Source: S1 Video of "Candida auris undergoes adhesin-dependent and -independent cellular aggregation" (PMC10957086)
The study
The authors grow strains of the pathogenic yeast C. auris in different media, or with echinocandin antifungals, compare cell aggregation, and test how the yeast interacts with host cells.

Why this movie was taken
It belongs to a set comparing how macrophages deal with yeast grown in different ways before co-culture. Here wild-type strain UACa20 (clade III) was pre-grown in the defined minimal medium RPMI-1640 without drug, washed, and added in CO2-independent medium to macrophages derived from the human THP-1 monocyte line (MOI given as 1:3). Single-panel view: differential interference contrast (grey) overlaid with a red channel for propidium iodide, included to highlight dead macrophages and yeast. Spinning disk confocal microscope; one image every 3 min for 2 h according to the paper. No clock is printed. The file has 96 frames, about 50 distinct, so some repeat; the first and last frames look different, and whether they show one continuous field is unsure. Scale bar 15 µm.

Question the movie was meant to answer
How do macrophages and yeast cells grown in RPMI-1640 interact over time?

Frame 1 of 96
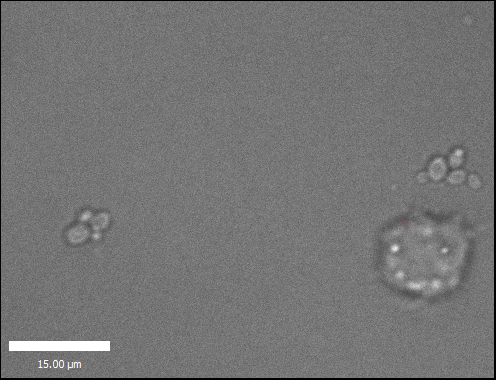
A macrophage derived from THP-1 monocytes shares the field with two small groups of *C. auris*, and neither group has been engulfed. Macrophages normally find yeast by extending ruffles and protrusions. Receptors such as Dectin-1 then bind exposed wall β-glucan, and actin drives the membrane around the particle to seal a phagosome that later acidifies. In other work, the outer mannan layer of *C. auris* hides much of that glucan and weakens recognition. The movie asks whether yeast pre-grown in RPMI-1640 is contacted, taken up one cell at a time or as a group, and whether either partner dies.

The macrophage is rounded, about 13 µm across, with an uneven rim that is probably ruffling. Its refractile granules, likely vesicles or lipid droplets, lie mostly toward the periphery. The yeasts are ovoid, up to about 3 µm long, and some carry smaller attached cells that look like buds. They sit in loose groups of about four or five rather than a large aggregate, one only a few micrometres from the macrophage and the other roughly 40 µm away. Propidium iodide enters only cells with broken membranes. Neither the macrophage nucleus nor any yeast is stained, so both appear intact; one faint speck at the macrophage rim is too small to indicate death.

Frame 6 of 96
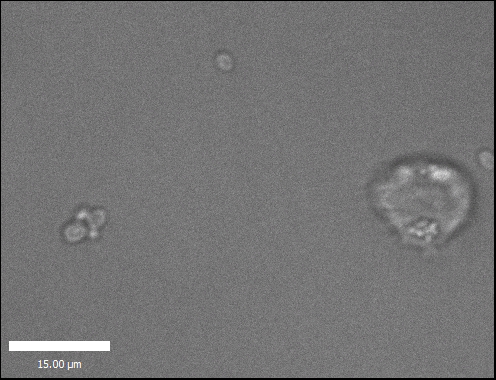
The macrophage has polarised, crawled onto the nearby *C. auris* group and probably engulfed most of it, but not all. Its scattered granules first gathered at the pole facing away from the yeast as the cell elongated, marking a rear. A broad, thin front then spread over the group while several yeasts still bulged from its leading edge. Now the cell has rounded up about 8–9 µm from its start, over the site the yeasts occupied. One ovoid yeast stands clear of it, a few micrometres away at the edge of the field; it was probably pushed aside or missed, although it could have drifted in. Actin-driven protrusion at the front, with contraction behind, would explain the advance.

Several yeasts were met almost together, so any uptake was of a loose group, within three image steps of the start. Bright bodies near the front may be yeast in phagosomes, but without a label for internalised yeast, some could lie above or below the macrophage. Neither partner takes up propidium iodide. The distant group is untouched, and the lone yeast now in open medium probably drifted in.

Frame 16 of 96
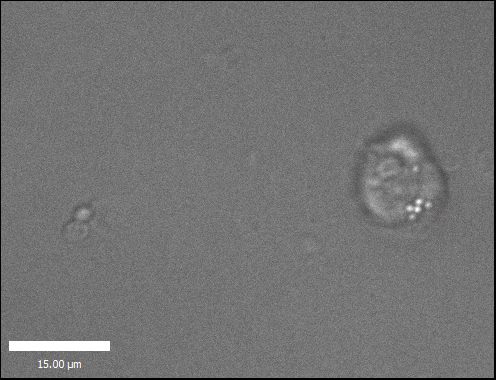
The macrophage stays alive, motile and polarised after meeting the group, and the case for uptake is now stronger. A ring-shaped, yeast-sized body has become distinct in its front half and stays inside the outline as the cell changes shape, as expected for *C. auris* in a phagosome. No such ring was visible in this cell before it reached the yeast. A yeast lying above or below the cell is still possible, and nothing here reports phagosome acidification or killing.

The front bulges and throws out ruffles, then tapers, while the cell shifts about 5 µm in that direction. This is probably continued actin-driven protrusion. The refractile granules remain near the opposite side and resolve into spheres under 1 µm, too small for whole yeasts and more likely lipid droplets or vesicles.

The yeast left beside the macrophage keeps its place at the field's edge, and a faint curved trace now shows at the macrophage's rear rim. The lone yeast stopped moving before it dimmed and leaves a faint outline in place, so it probably settled on the substrate while focus shifted. Part of the distant group dims in the same images, again without macrophage contact. Propidium iodide gives only a faint, passing speck at the macrophage rim, with no nuclear staining.

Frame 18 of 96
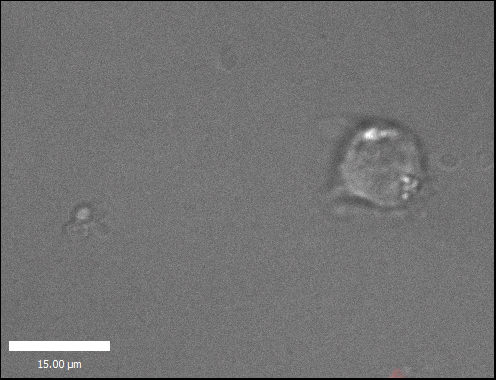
The macrophage keeps crawling with the same polarity, its granule cluster still at the rear, and has moved almost 4 µm further in one image step, or 1.2–1.5 µm per minute. It has also become rounder, while a small foot and a thin, faint fringe extend from its base, probably lamellipodia or adhesions gripping the substrate as actomyosin tension pulls in the body.

Its withdrawal uncovers a yeast-sized oval on ground it had covered since meeting the first group, where only a faint trace touched its rim before. A second oval, visible outside the macrophage throughout, lies a few micrometres beyond. The simplest reading is that two *C. auris* from that group were left behind, one covered but not engulfed and one never taken; release after uptake, or drift into place, is less likely but not excluded. Covering a yeast is therefore not proof of uptake.

The ring-shaped body in the front half is no longer distinct. The phagosome may have shifted out of focus as the cell rounded, so this frame shows neither digestion nor escape.

Propidium iodide marks a small object at the field's edge, possibly a dead yeast or debris. The macrophage and distant yeasts remain unstained.

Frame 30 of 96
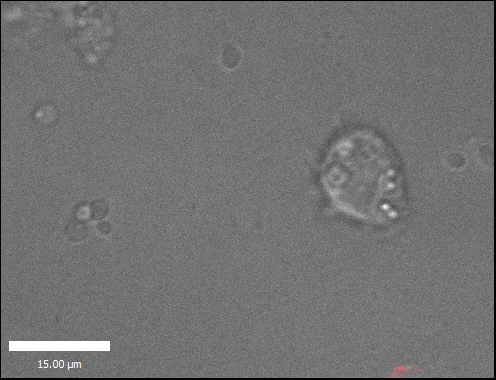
The macrophage alternates between reaching forward and pulling back, with only about 3 µm of net movement. It sent out long ruffling protrusions from its front, away from the granule-rich rear, then retracted them and rounded up. While the front was extended, a fine thread briefly linked the rear to the nearer yeast it had left; this was probably a retraction fibre or filopodium, and it drew nothing in. Actin-driven probing followed by actomyosin contraction, without adhesion firm enough to carry the cell onward, would explain the cycle.

A ring-shaped body about 3 µm wide has reappeared in its front half, now with a bright inner spot. It persists through the retraction, which strengthens the case for an engulfed *C. auris* and suggests its earlier disappearance was a focus effect. It shows no clear sign of digestion.

The distant group again shows about four yeasts, and the lone yeast is clear again at the spot where it dimmed, so both fadings were focus effects. These yeasts and the two left behind the macrophage remain uneaten, so proximity alone has not triggered uptake. A granular cell, probably another macrophage, has entered at the far side of the field, about 40 µm away, and a yeast-sized body now floats near it. Propidium iodide still stains only the object at the field's edge.

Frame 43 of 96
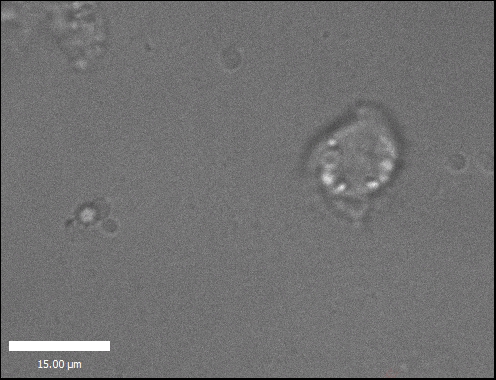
The macrophage has lost its single front–rear axis and now probes in turn from different sides, ending only about 3 µm from where it was. It reached out from the old front, then put a curved process toward the nearest yeast, stopping about 4 µm short, and withdrew it. After that it ruffled and tapered from another side, and now extends a thin, pointed protrusion. Its refractile granules, until recently mostly at the rear, now line both flanks and the base around a smoother centre, possibly the nucleus. Competing sites of actin assembly, none dominant, could explain this, as could the lack of a sustained directional cue.

The ring-shaped body stayed visible at first, then blurred during the shape changes. A smaller, fainter ring now lies on the same side, but I cannot be sure it is the same body, so the fate of the presumed engulfed *C. auris* stays open.

The two yeasts left behind, the nearer about 7 µm away, and the distant group remain uneaten. A dark knob about 1 µm across has appeared on the flank of the largest yeast in the distant group, possibly a new bud. The macrophage still excludes propidium iodide; the stained object at the field's edge comes and goes, probably with focus or drift.

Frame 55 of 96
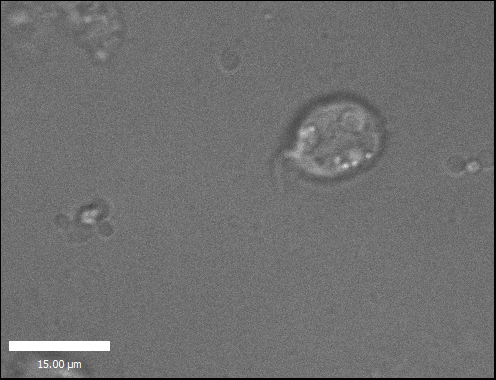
The macrophage keeps probing without committing to a direction, shifting only about 4 µm and ending slightly farther from the nearby *C. auris*. It withdrew its pointed protrusion and rounded up, then tapered, spread a ruffled rim and sent thin processes from different sides before rounding again with one fine process left. Short-lived actin protrusions and repeated contraction could explain this. The processes may instead be retraction fibres, left where adhesions held as the cell pulled back.

A yeast-sized body on one flank brightened, then resolved into a ring. Now a second ring, about 3–3.5 µm wide, lies on the opposite side of the cell, with a less distinct one still near the first flank. This fits more than one engulfed yeast, although empty vacuoles remain possible, and killing or growth cannot be judged.

In the distant group, the knob on the largest yeast has become a rounded cell about 2 µm wide, still attached. The lone yeast and the one left behind keep a nearly constant width meanwhile, so this is probably real budding rather than focus alone. Yeast out of the macrophage's reach therefore appears alive and growing. A small refractile body has appeared beside the nearby yeast, probably by drift. Another large cell, probably a macrophage, skirts the field's edge below the distant group without touching it. The tracked macrophage still excludes propidium iodide.

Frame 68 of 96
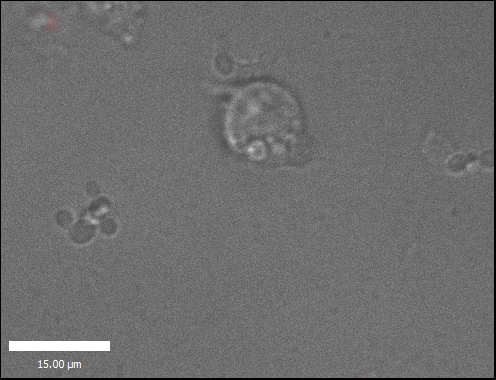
The macrophage has regained a direction, travelled about 12 µm and reached a lone *C. auris* that was about 12 µm from its edge. It first spread broadly and rounded up, then advanced in steps with some backsliding. Fine processes now extend beside the yeast, while a thin veil or fibres trail behind. The yeast, which had held its place for a long time, has shifted by a little over 1 µm while the yeasts elsewhere have not, so the macrophage is probably already pulling or pushing it. Actin-driven protrusion and rear contraction would explain the approach; attraction to the yeast is possible, but a chance encounter is not excluded. Engulfment has not occurred.

During the spreading, two rings about 3–3.5 µm wide were clear at once and moved within the deforming cell, strengthening the case for at least two phagocytosed yeasts. They later blurred, and one ring now lies near the rear, without clear digestion or escape.

Yeast growth continued outside. In the distant group the attached cell has reached about 2.5 µm and a smaller neighbour has widened from about 2.1 to 2.4 µm. A small cell came into view beside the lone yeast within two or three images, too fast for a bud of that size, so focus or settling is likelier there; it is hard to see now that the yeast has been moved. Another at the top of the distant group could be either.

Propidium iodide newly marks a small body near the other granular cell, which may be dead yeast or damaged host material. The tracked macrophage remains unstained.

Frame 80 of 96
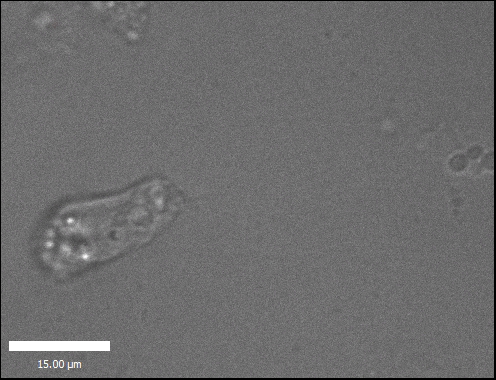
The macrophage has met two yeast targets in succession and probably engulfed both. It first advanced over the lone *C. auris* and its small attached cell. When it moved off, neither was left behind, so they were probably phagocytosed rather than simply covered.

It then reversed toward the group of five or six yeasts, putting out a thin sheet, probably an actin-rich lamellipodium, before contact. Next it wrapped a thin veil around the group and broke up its arrangement: several yeasts were drawn toward the cell body, while one bright, refractile cell, probably a yeast, lay several micrometres beyond the site at the veil's far margin. Now the elongated macrophage, about 22 µm long, lies over all of this ground and no yeast of that group is clear outside it. The final rush covered about 21–23 µm in two image steps, or 3.5–4.5 µm per minute. Mouse J774.1 macrophages tracked with other *Candida* species average about 1 µm per minute (PMC4238376). This burst, begun with the sheet already facing the yeast, favours directed pursuit, though the cue is unknown.

The loosely joined cells, including the recent buds, were taken in one sweep, but individual yeasts cannot be counted inside and some may lie beneath. Bright bodies at the front could be granules or cargo. The macrophage still excludes propidium iodide, and the yeasts at the far edge of the field remain uneaten.

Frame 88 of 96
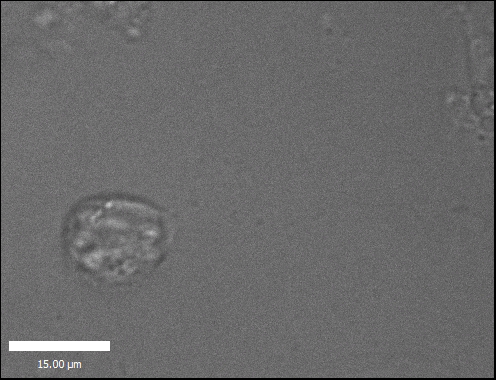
The macrophage has stopped its rush and rounded up over the site of its last *C. auris* meal, to about 15 by 14 µm. Its trailing end shortened to a thin tail and was drawn in, then its former front pulled back too, so its centre barely moved. Actomyosin contraction after loss of the dominant front would explain this. No yeast has been left behind, which favours uptake. Yeast-sized rings about 3 µm wide became visible inside as it rounded, then blurred among crowded bodies, and the granules dispersed from their cluster. These rings are probably phagosomes holding yeast, but they cannot be counted and show no clear digestion.

At the far edge of the field, another granular cell, probably a second macrophage, entered and covered the yeasts there. It has now shifted away from their original site, where none remain visible, so it probably engulfed or carried them off. It is cut by the field edge, so this is not certain. Propidium iodide stains neither cell.

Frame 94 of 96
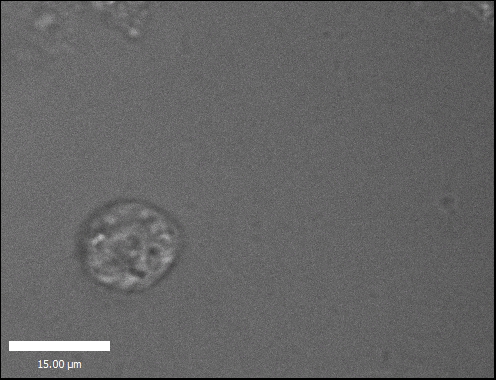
The macrophage has settled into a quiet, rounded state after its run of meals, about 15 by 13.5 µm with a smooth outline and no clear protrusion. It shifts only 2–3 µm and shows no new front, so actin is probably held in an even cortex. A pause while it handles its cargo would fit, as would weaker adhesion or early stress; persistent exclusion of propidium iodide argues only against a broken membrane. Its interior keeps rearranging, with bright and dark bodies changing position between images, so organelles and presumed phagosomes are probably still moving. No ring can be followed throughout, so digestion or survival of the engulfed *C. auris* stays unresolved.

The second macrophage has moved about 14 µm along the field's edge and almost out of view. It leaves no yeast group behind, which strengthens the case for uptake or removal. Only faint, unidentified small bodies remain in the open medium, so nearly all visible yeasts have been cleared, without detectable macrophage death.

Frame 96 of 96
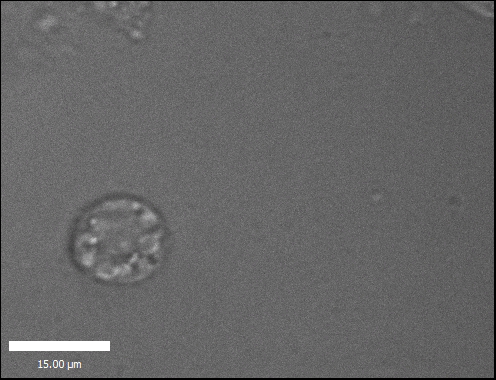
The macrophage ends the movie alive, rounded and nearly stationary, having shifted only about 2 µm. It is about 14 by 13.5 µm, with a smooth outline apart from a slight notch on one side and no new front, which fits a cortex under even actomyosin tension. Inside, the bright and dark bodies now lie mostly around the periphery of a smoother central area, possibly the nucleus, though a change of focus could contribute. Several peripheral bodies form partial rings about 3 µm wide, the size expected for *C. auris* in phagosomes, but vacuoles would look similar.

The second macrophage shows only a thin curved margin at the field's edge. A small, faint body now visible in the open medium probably drifted in or came into focus.

Propidium iodide stains no cell here. Overall, the movie supports repeated, probable uptake of single and loosely grouped RPMI-grown yeasts, without detectable macrophage lysis. Whether those yeasts survive inside remains unanswered.

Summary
Macrophages clear yeast by crawling with actin-driven protrusions, binding the fungal wall and closing phagosomes around it. The file holds 50 distinct images, which span 2 h at about 2.4 min each or nearly 2.5 h at the stated 3 min; times below give both.

The tracked THP-1 macrophage polarised and covered a loose *C. auris* group within 7–9 min (frame 6). One yeast stood outside it, and another was uncovered on the group's ground as it moved off (frame 18, 22–27 min), so this first uptake was probably incomplete. Until about 70–84 min (frame 55) it mostly probed from changing sides, while rings about 3 µm wide, not seen before contact and probably yeast in phagosomes, appeared inside. Meanwhile the untouched distant group grew: a bud enlarged from about 1 to 2.5 µm (frames 43 to 68). The macrophage then reached and displaced a lone yeast (frame 68, 86–105 min), probably engulfed it, reversed and covered the distant group (frame 80, 100–123 min). It later rounded up, leaving no yeast of that group behind. A second macrophage probably removed the yeasts at the far edge. Neither macrophage took up propidium iodide.

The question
The movie answers partly. Macrophages contact RPMI-grown *C. auris* repeatedly and probably take up both single yeasts and small loose groups, without visible lysis during the recording. Frames 1 and 6 show the first encounter, 18 the yeasts left behind, 55 the internal rings, 68 to 80 the later approaches and covering, and 88 to 96 the cleared sites and an unstained, rounded macrophage. Uptake remains an inference, because no label separates internalised yeast from yeast above or below the cell. Yeast outside macrophages probably kept budding, but digestion, intracellular growth and survival after uptake cannot be judged. With one macrophage followed throughout and no other growth condition shown here, the movie cannot establish an effect of RPMI-1640.

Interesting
1. The macrophage switched from undirected probing to a fast approach of about 21–23 µm in two image steps (frames 76 to 80), with a thin sheet already facing the yeast. Recent feeding or a diffusible yeast signal could have triggered it. I am moderately sure of the switch, but not of its cause. Tracking many cells with live, killed or washed yeast, with chemotactic receptors blocked, would test this.

2. Two yeasts stayed uneaten at the first group's site (frames 18 to 82), although the macrophage had lain over one, probed to within about 4 µm and once touched or nearly touched one with a thread. They may have failed to bind, perhaps through mannan masking of glucan, or been released; drift into place is less likely. Confidence is moderate that they were left behind, low for why. Prelabelled yeast, an outside-only stain and z-stacks would distinguish these, and glucan staining would test masking.

3. Uneaten yeasts appeared to bud while the macrophage probed elsewhere (frames 43 to 76), so late contact means larger clusters to engulf. I am fairly confident of growth for the bud on the largest yeast, whose neighbours elsewhere kept their width, and less so for small cells that came into view suddenly. Fluorescent yeast imaged in z-stacks would separate budding from focus.

4. After its last meal, the macrophage rounded up, stopped travelling and redistributed its granules (frames 88 to 96). This could be cargo handling, weaker adhesion or early stress. I am confident of the change, not its meaning. Longer imaging with actin, lysosome and caspase reporters, against unfed and bead-fed macrophages, would help.

